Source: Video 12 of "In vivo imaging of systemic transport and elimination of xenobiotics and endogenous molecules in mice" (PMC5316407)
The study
The authors use two-photon microscopy in living, anaesthetised mice to follow fluorescent compounds through the compartments of intact liver, kidney and intestine.

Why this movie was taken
It is the intestinal recording for dextran. A wild-type mouse was pre-injected with TMRE (red), a mitochondrial membrane potential dye that here shows tissue morphology, including the small intestinal crypts (rounded red profiles). Fluorescein-labeled 10 kDa dextran (green, 30 mg/kg) was injected into the tail vein. Blue is not explained for this movie; it may be a nuclear dye or the tissue's own signal. The intestine was left uncut, bathed in atropine to reduce peristalsis, and viewed at crypt level, where blood vessels, capillaries and lymph vessels (lacteals) also lie. Single panel. The printed clock runs from 0.0 to 63.2 min; scale bar 50 µm.

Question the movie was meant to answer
Where in the intestinal tissue does dextran given into the blood appear, and how does its signal in each compartment change over time?

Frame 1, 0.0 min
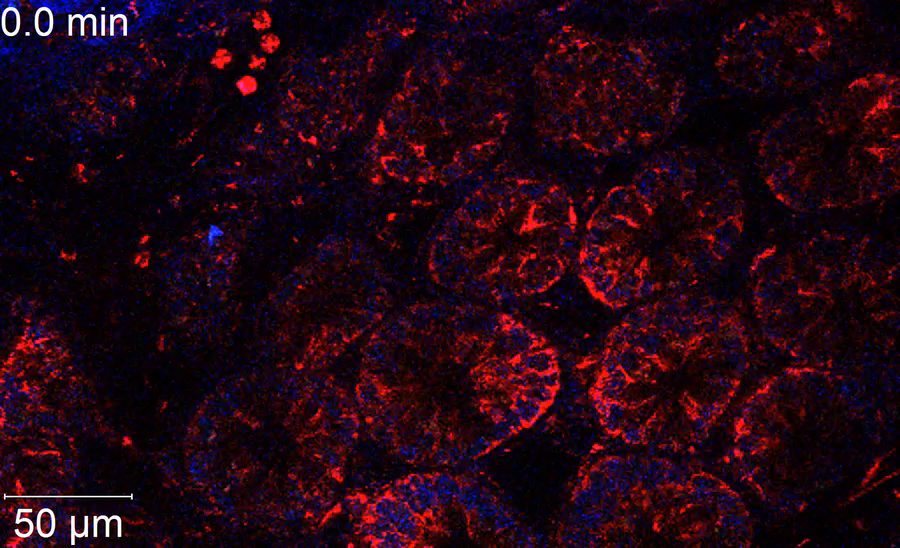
The mouse's intestinal mucosa is at baseline: mitochondria hold TMRE, and no convincing dextran signal is present in any compartment. Small intestinal crypts, cut across, appear as rosettes of epithelial cells around dim centres, probably the narrow lumens. Their stem and progenitor cells renew the lining, while Paneth cells at the base secrete antimicrobial proteins. TMRE accumulates in energised mitochondria, so its retention along many cells' basal and lateral regions argues that the epithelium is alive and respiring; differences between crypts may partly reflect focal depth.

Between the crypts lies the lamina propria, whose capillaries feed the epithelium and whose lymphatics drain fluid and macromolecules. It is mostly dark here, with small scattered TMRE-bright cells or fragments and a cluster of strongly loaded round cells, possibly immune cells. The broad dark region beside the crypts could be stroma or a vessel; without a tracer I cannot tell which.

The experiment now tests the barriers in series. Dextran of 10 kDa is hydrophilic and crosses membranes poorly, but intestinal capillaries are known to be fenestrated, so it should leak into the interstitium. Epithelial tight junctions should largely keep it out of the crypt lumen, leaving lymphatic drainage, return to blood and renal filtration to clear it.

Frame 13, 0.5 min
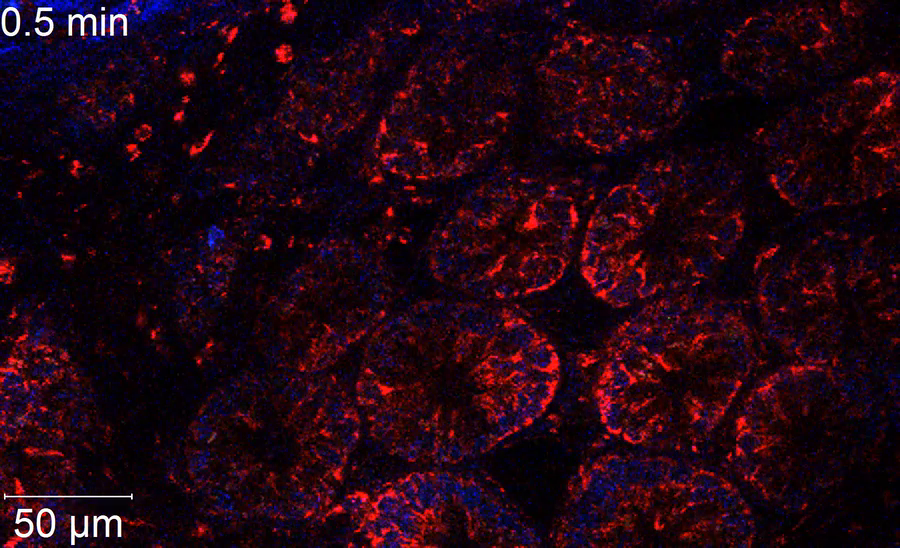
The blood is already circulating through the broad dark region beside the crypts, but it carries no detectable dextran yet. TMRE-loaded cells there change position within seconds, and the cluster of round cells has dispersed or moved on. Some bodies smear into thin serrated streaks, as expected when a cell travels appreciably while the laser scans it line by line. At least part of that region is therefore a vessel, and many of its bright bodies are passing cells rather than fixed stroma.

Red cells lack mitochondria, so the roughly 8 µm bodies are probably leukocytes and the smaller ones perhaps platelets. The streaks favour blood flow over slower lymph, though flow direction is unclear. A few bodies hold their place throughout, so they may be adherent leukocytes or resident cells.

The crypt epithelium keeps its TMRE pattern, consistent with sustained mitochondrial polarisation. With perfusion working, dextran should enter the vessels first.

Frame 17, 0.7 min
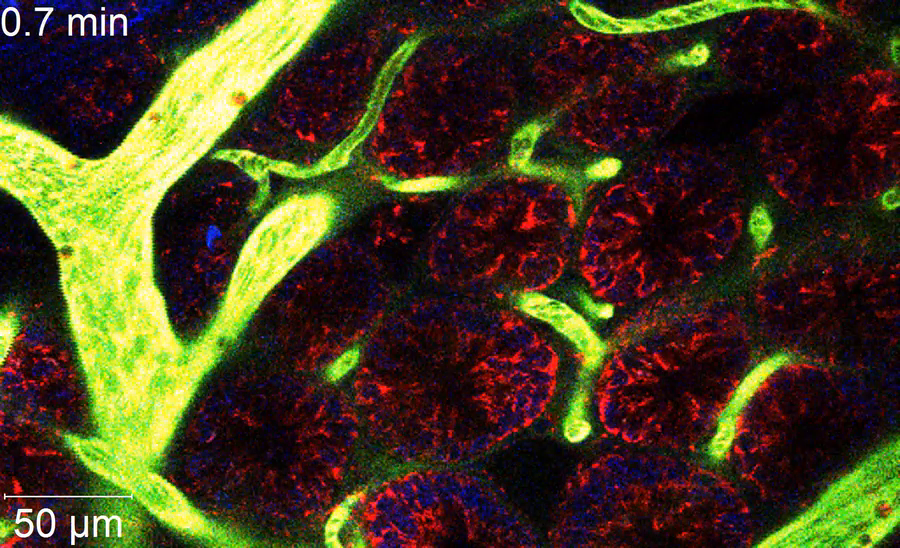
The first pass of dextran is sweeping through the mucosal circulation, and the order of filling shows the vessel hierarchy. Within seconds, dextran lights the narrow capillaries around the crypts while the broad branched trunk is still almost empty. A tributary joining the trunk carries labelled plasma as a stream beside unlabelled blood, the laminar pattern expected where inflows have not yet mixed. The trunk then fills, as does another wide vessel across the field. This sequence suggests that both are collecting venules downstream of the capillaries, and it confirms that the region I was unsure of is blood vessel.

Darker flecks and streaks in the plasma are probably red cells excluding dextran. The plasma is now so bright that it masks most TMRE-loaded circulating cells.

Vessel edges are sharp, and the crypt epithelium and lumens show no clear dextran. A faint haze between crypts may be early leakage or out-of-focus vessels. Dark gaps remain unfilled, so they are probably stroma or lymphatics.

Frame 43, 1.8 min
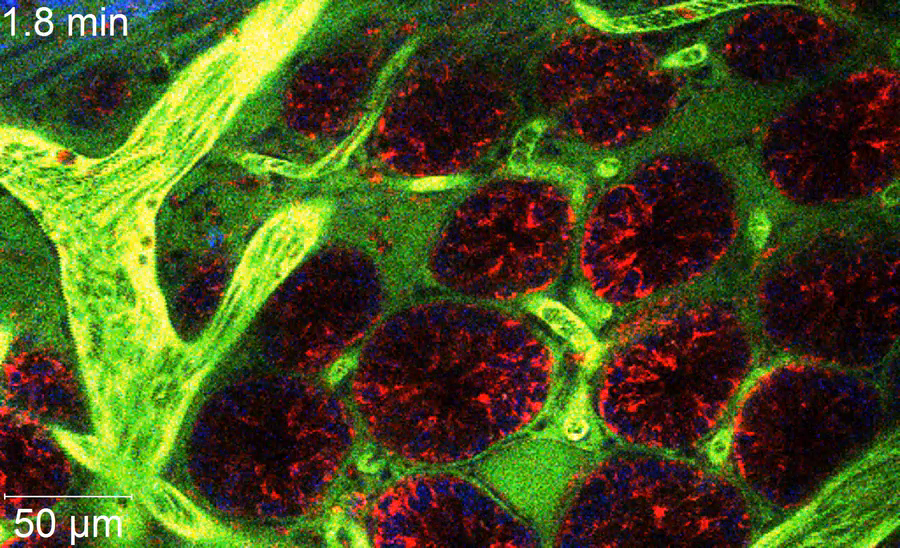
Dextran is now escaping the blood, and within about a minute the lamina propria fills around the crypts. The narrow seams beside capillaries and crypt bases already carry a faint haze while the wider gaps are dark. The gaps then brighten steadily, an order that fits leakage through fenestrated capillaries followed by spread through interstitial fluid.

The gap between the lower crypts ends up evenly bright, brighter than many neighbouring seams, and bounded by a thin dark line. This suggests an open, fluid-filled space, probably a lymphatic taking up interstitial fluid, with its endothelium as the line; a pocket of loose stroma remains possible. TMRE-bright bodies in another filling gap may be immune cells.

The crypts stand out as dark silhouettes with unlabelled lumens, so their epithelium is excluding dextran from its cells and blocking detectable paracellular passage. Plasma in several vessels looks dimmer and red-cell shadows are clearer, consistent with the bolus mixing and dextran leaving the circulation.

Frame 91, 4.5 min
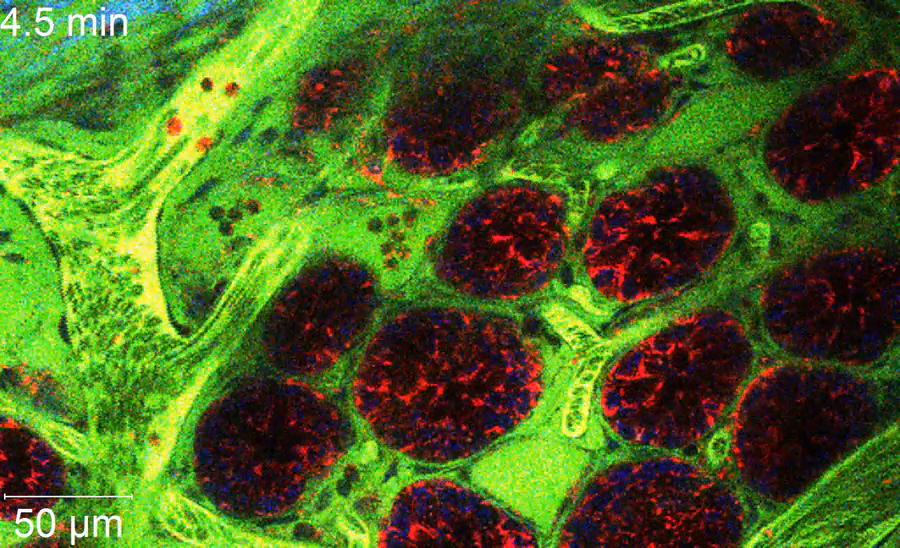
Dextran keeps passing from plasma into the tissue, and the two compartments are approaching balance. The lamina propria brightens steadily over these three minutes while the brightest plasma in the trunk falls slightly, so vessel and surroundings now differ much less. The walls of the venules stand out as thin dark lines with thicker spots, probably endothelial or pericyte cell bodies excluding dextran on both sides.

The space between the lower crypts remains among the brightest outside the blood. The wide spaces beside the trunk now fill just as evenly. Groups of round, dextran-excluding cells in two of them drop out for a few seconds, together at about 2.7 to 2.8 min, and return near the same places in altered arrangements. Cells swept along by lymph would not keep returning to one spot, so resident immune cells carried through focus by breathing or gut movement are the likelier reading, perhaps with some movement of their own. They do not identify the spaces as lymphatics.

In the trunk, red cells become densely packed and resolved as individual shadows, possibly because flow is slower; at about 4.0 min a plug of nearly red-cell-free plasma spans the vessel. Leukocytes with variable TMRE pass through. The crypt epithelium and lumens still exclude dextran, so the epithelial barrier is holding.

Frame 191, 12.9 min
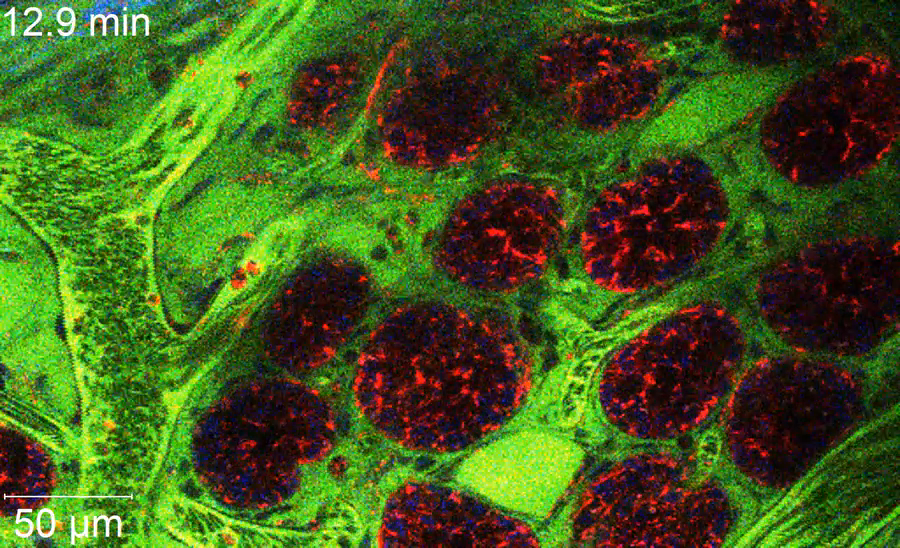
Clearance from the blood is now overtaking delivery to the tissue. Plasma in the trunk dims across these eight minutes, probably mainly by renal filtration, with some dextran still leaking into tissue. The lamina propria beside the trunk peaks at about 6 min and then declines, so delivery there has already passed its maximum. The space between the lower crypts and a similar one between the upper crypts reach their highest signal only at about 10 min and stand out more sharply by the end, although a focal shift near 6.6 min blurs the exact timing. A later peak suits lymphatics or other free fluid fed from the interstitium; free fluid would also outshine stroma, where cells and matrix exclude dextran.

In the trunk, red cells occupy a dense core, while TMRE-loaded leukocytes repeatedly appear in the plasma layer along the wall. This is margination, typical of venules; their changing positions give no proof of firm adhesion.

The crypts retain TMRE. Their interiors remain free of clear dextran, although the optical section has moved and narrow lumens are no longer well resolved, so the epithelial barrier still appears to hold.

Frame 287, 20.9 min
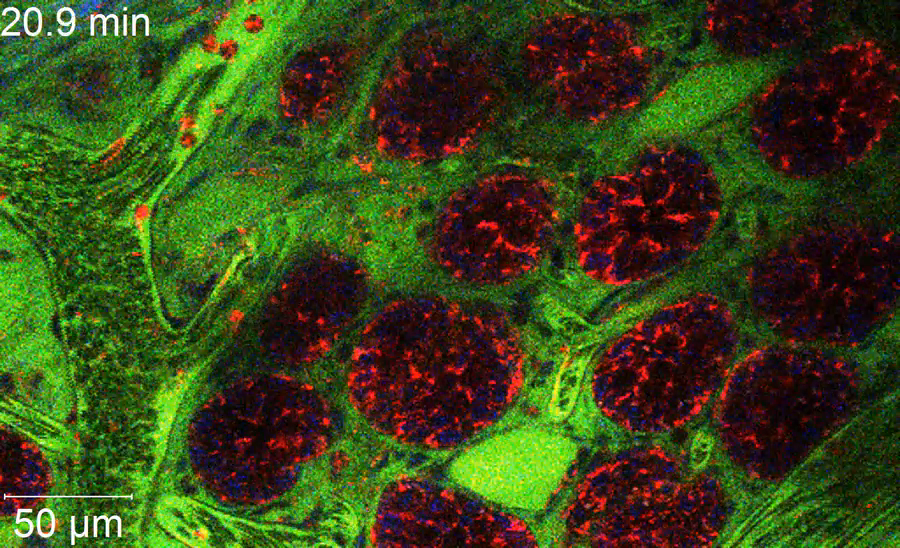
Dextran is now leaving blood and tissue together, and the blood is losing it fastest. Plasma in the trunk drops by roughly a third over these eight minutes and the lamina propria by about a fifth. The space between the lower crypts looks steady because its signal sits near the display ceiling; its fainter bleed-through into the TMRE channel shows a loss of about a fifth, while the upper space loses about a tenth. The lower space now outshines most of the plasma. It shows no red-cell shadows and lags the blood, as expected of a lymphatic still receiving tracer from the interstitium, though a slowly exchanging fluid pocket would look similar. As plasma falls, the leakage gradient weakens and some dextran may diffuse back into capillaries.

TMRE-loaded cells keep reappearing along the venule walls, notably at the branch corner and in the upper branch. Several show dark centres, as expected if nuclei exclude the mitochondrial dye, which strengthens their identity as leukocytes. They may be rolling or pausing where shear is low, but I cannot track individuals well enough to claim adhesion.

Crypts retain TMRE, and their interiors still lack clear dextran.

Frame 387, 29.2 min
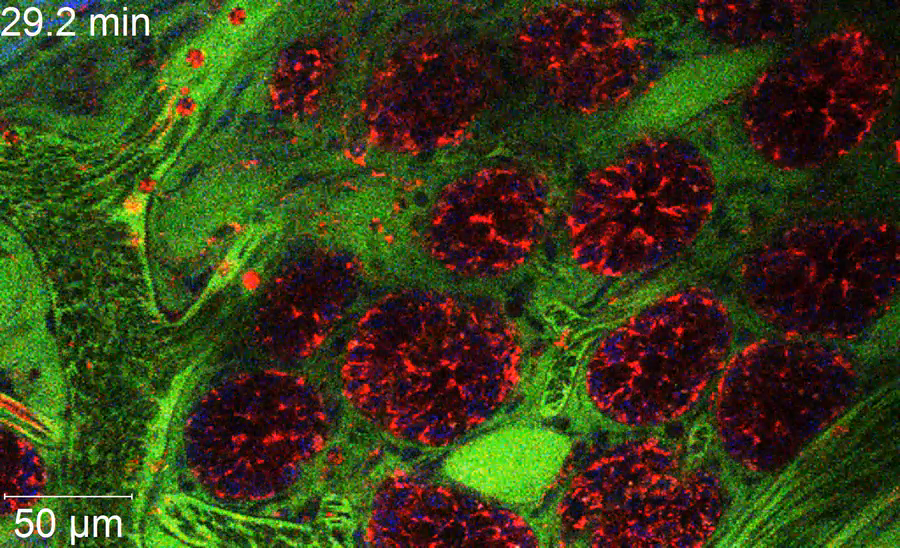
Dextran keeps washing out slowly, with the two bright spaces between crypts fading in parallel. Each loses rather less than a tenth over these eight minutes, while the lamina propria loses about a seventh and plasma slightly more. Both spaces keep their sharp outline, so both exchange more slowly than the stroma around them. The lower one is simply brighter, perhaps because it fills more of the focal depth. Slow lymph flow would explain this, but poorly drained fluid pockets remain possible.

Blood flow varies locally. In the capillary between the central crypts, red cells alternate between separate shadows and drawn-out streaks, suggesting that flow slows and resumes. In the trunk, the cell-poor plasma layer along the far wall, a feature of the earlier flow, comes and goes at about 24 to 25 min and is lost by about 26 min, so the red-cell core now reaches that wall. The inflows from the two branches and the tributary have probably changed their balance. In a narrow side vessel, an elongated TMRE-bright body appears repeatedly, perhaps a leukocyte squeezed lengthwise or smeared by scanning.

Crypts keep their TMRE, and their interiors still show no clear dextran about half an hour in.

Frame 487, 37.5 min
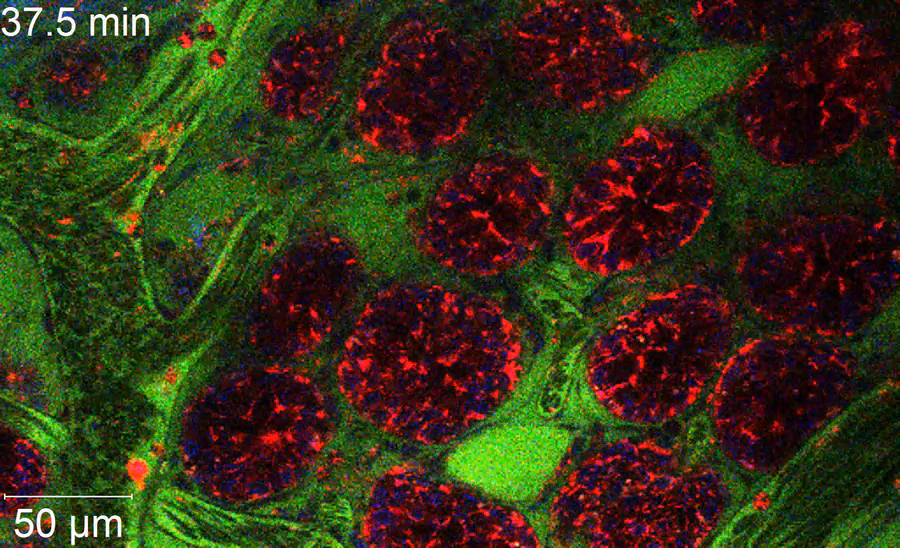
Dextran continues its slow exit, and the contrast between free fluid and stroma grows. Over these eight minutes the lamina propria loses between a fifth and a quarter of its signal and plasma about a fifth, while the two bright spaces between crypts each lose about a sixth. The lower space therefore does clear, in step with the upper one, but remains among the brightest compartments. Both still clear more slowly than stroma, which fits lymphatics or poorly exchanging fluid.

In the trunk, the far wall still lacks its cell-poor layer, while the plasma beside the crypt-side wall forms a wedge just past the tributary's entry. Merging streams probably leave a low-shear pocket there that red cells rarely enter. A large, strongly TMRE-loaded round cell has come to rest at this wall since about 36.8 min and is still there at 37.5. Other leukocytes keep appearing in this layer and at the branch corner, but their positions change, so repeated passage or brief pausing explains them as well as adhesion.

The crypts remain TMRE-loaded, and their interiors show no clear dextran.

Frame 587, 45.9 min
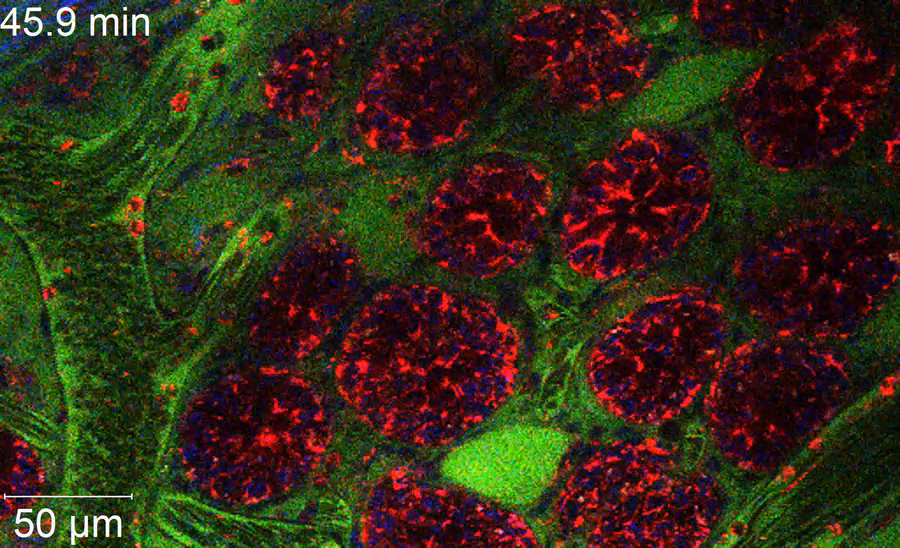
Dextran keeps leaving the mucosa slowly, with little new in the tissue: the lamina propria loses about a tenth to a sixth of its signal and the two bright spaces between crypts about a tenth, the lower one still outshining nearly everything. Such slow exchange suits a poorly drained fluid pocket or near-stagnant lymph, although lymph fed by labelled interstitium would also fade slowly.

The clearer changes are in the blood. The large, strongly TMRE-loaded round cell on the trunk's crypt-side wall holds its place until about 39.5 min, shifts by a few micrometres in its last half minute and is gone ten seconds later. Its stay of about 2.7 min amid flowing blood is good evidence that a leukocyte adhered and then detached. From about 38 min a cell-poor layer returns along the far wall and widens, while the plasma wedge on the crypt side narrows, so the red-cell core moves toward the crypts, perhaps because the inflows changed. In the capillary between the central crypts, red-cell shadows stay separate for most of this time and blur at the end; faster flow or focus could explain this.

Crypts keep TMRE and still exclude detectable dextran from their interiors.

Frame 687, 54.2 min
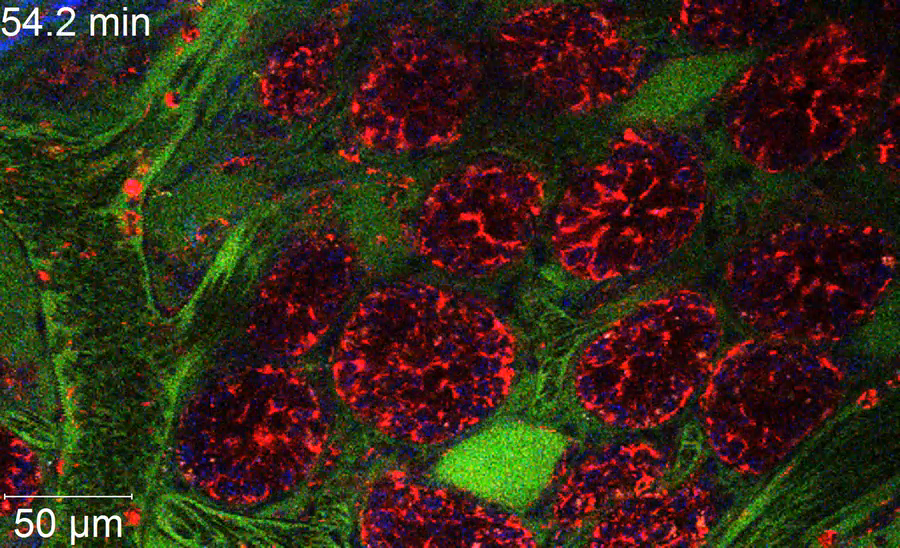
Leukocyte traffic through the venule's upper branch is brisk and mixed in speed, while dextran in the tissue barely moves. From 47.4 to about 53 min the branch carries groups of round, TMRE-loaded cells with dark centres. Their undistorted shapes mean they move little during each scan, in plasma with few red-cell streams. At 52.2 and again at 52.7 min a TMRE-bright body is drawn into a long streak along the same branch, as expected of a fast-moving cell, while round cells lie undistorted beside or upstream of it. Slow and fast streams therefore probably coexist there, with cells near the wall slowest, and a general slowing and recovery of flow need not be invoked.

At the branch corner the occupants change within tens of seconds: single cells, pairs and empty plasma alternate, and a large, strongly loaded cell is present at 50.7 min, absent at 51.4, and another like it appears at 54.2. This turnover argues for brief pausing in low shear rather than lasting adhesion.

Lamina propria and plasma dim little, and the space between the lower crypts stays brightest, consistent with very slow exchange. Crypts retain TMRE, and their interiors still lack clear dextran.

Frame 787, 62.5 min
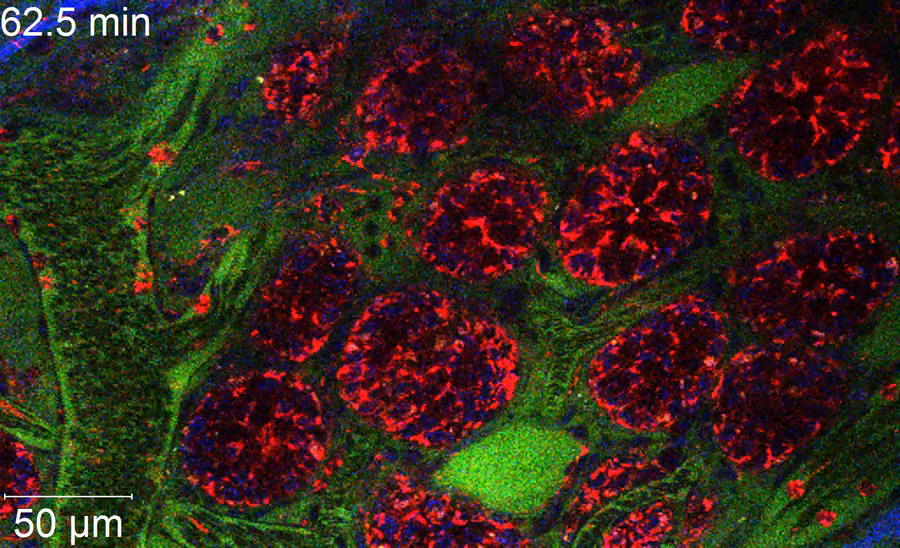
Some leukocytes now linger at the venule's branch corner while others pass, and dextran in the tissue declines only slowly. The strongly loaded cell seen there at 54.2 min is gone about ten seconds later. At about 56.7 min a round, dextran-excluding cell roughly 8 µm wide, with little TMRE, settles at the corner. It can be followed from scan to scan as it creeps about 10 µm along the wall by 58.5 min, then it is gone. That speed, about 5 µm per minute, is far below blood flow and fits a leukocyte crawling on or loosely held by endothelium; its weak TMRE suggests that leukocytes differ in mitochondrial content or polarisation. From about 60.3 to 61.7 min a TMRE-rimmed cell with a dark centre keeps its place at the same corner while neighbours come and go. Brief arrest is therefore supported; lasting adhesion is not.

In the gap left of the central crypts, even dextran signal gradually gives way to dark round cells and TMRE-bright fragments. Immune cells may have moved in, but neighbouring crypt profiles also change, so a focal shift is at least as likely.

After an hour, plasma and lamina propria still hold some dextran, and the lower space stays brightest. Crypts keep TMRE, and their interiors show no clear dextran, so the epithelial barrier appears to have held throughout.

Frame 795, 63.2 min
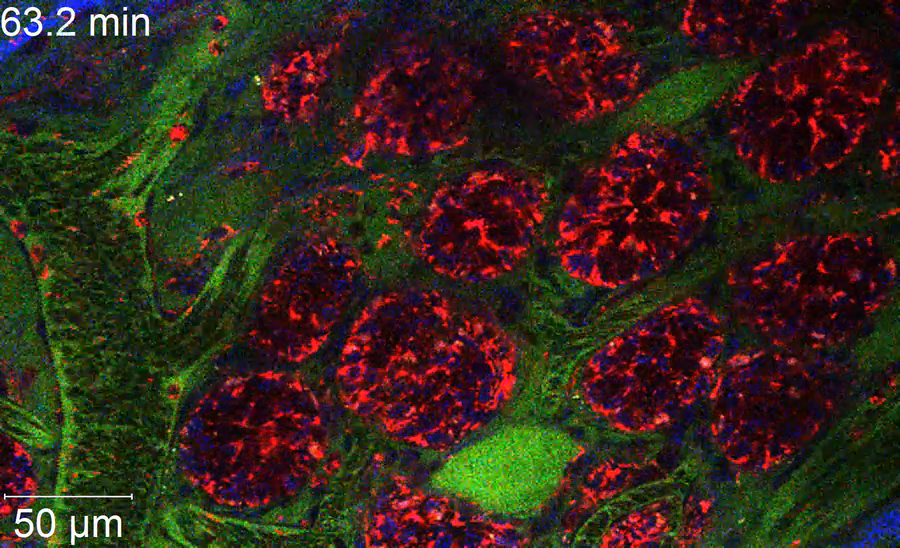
Some leukocytes appear to be held on the venule wall while others stream past. A TMRE-rimmed, dark-centred cell at the branch corner and two on the trunk's far wall keep almost the same positions for about 40 seconds. Meanwhile a pair just below the corner disappears within seconds, and a short column of cells forms there and is gone by 63.0 min. Brief arrest is again supported, probably through endothelial adhesion molecules, although cells within the vessel wall could look similar and lasting adhesion is untested. In the upper branch, a TMRE-bright body is drawn into a streak while a round one lies undistorted beside it, so fast and slow cells travel side by side.

Dextran shows no meaningful change in under a minute. The recording ends with tracer still in plasma and lamina propria, and brightest in the slowly clearing space between the lower crypts, whose identity as a lacteal remains unproven. Crypts retain TMRE and their interiors show no clear dextran: vessels leaked while the epithelial barrier appears to have held.

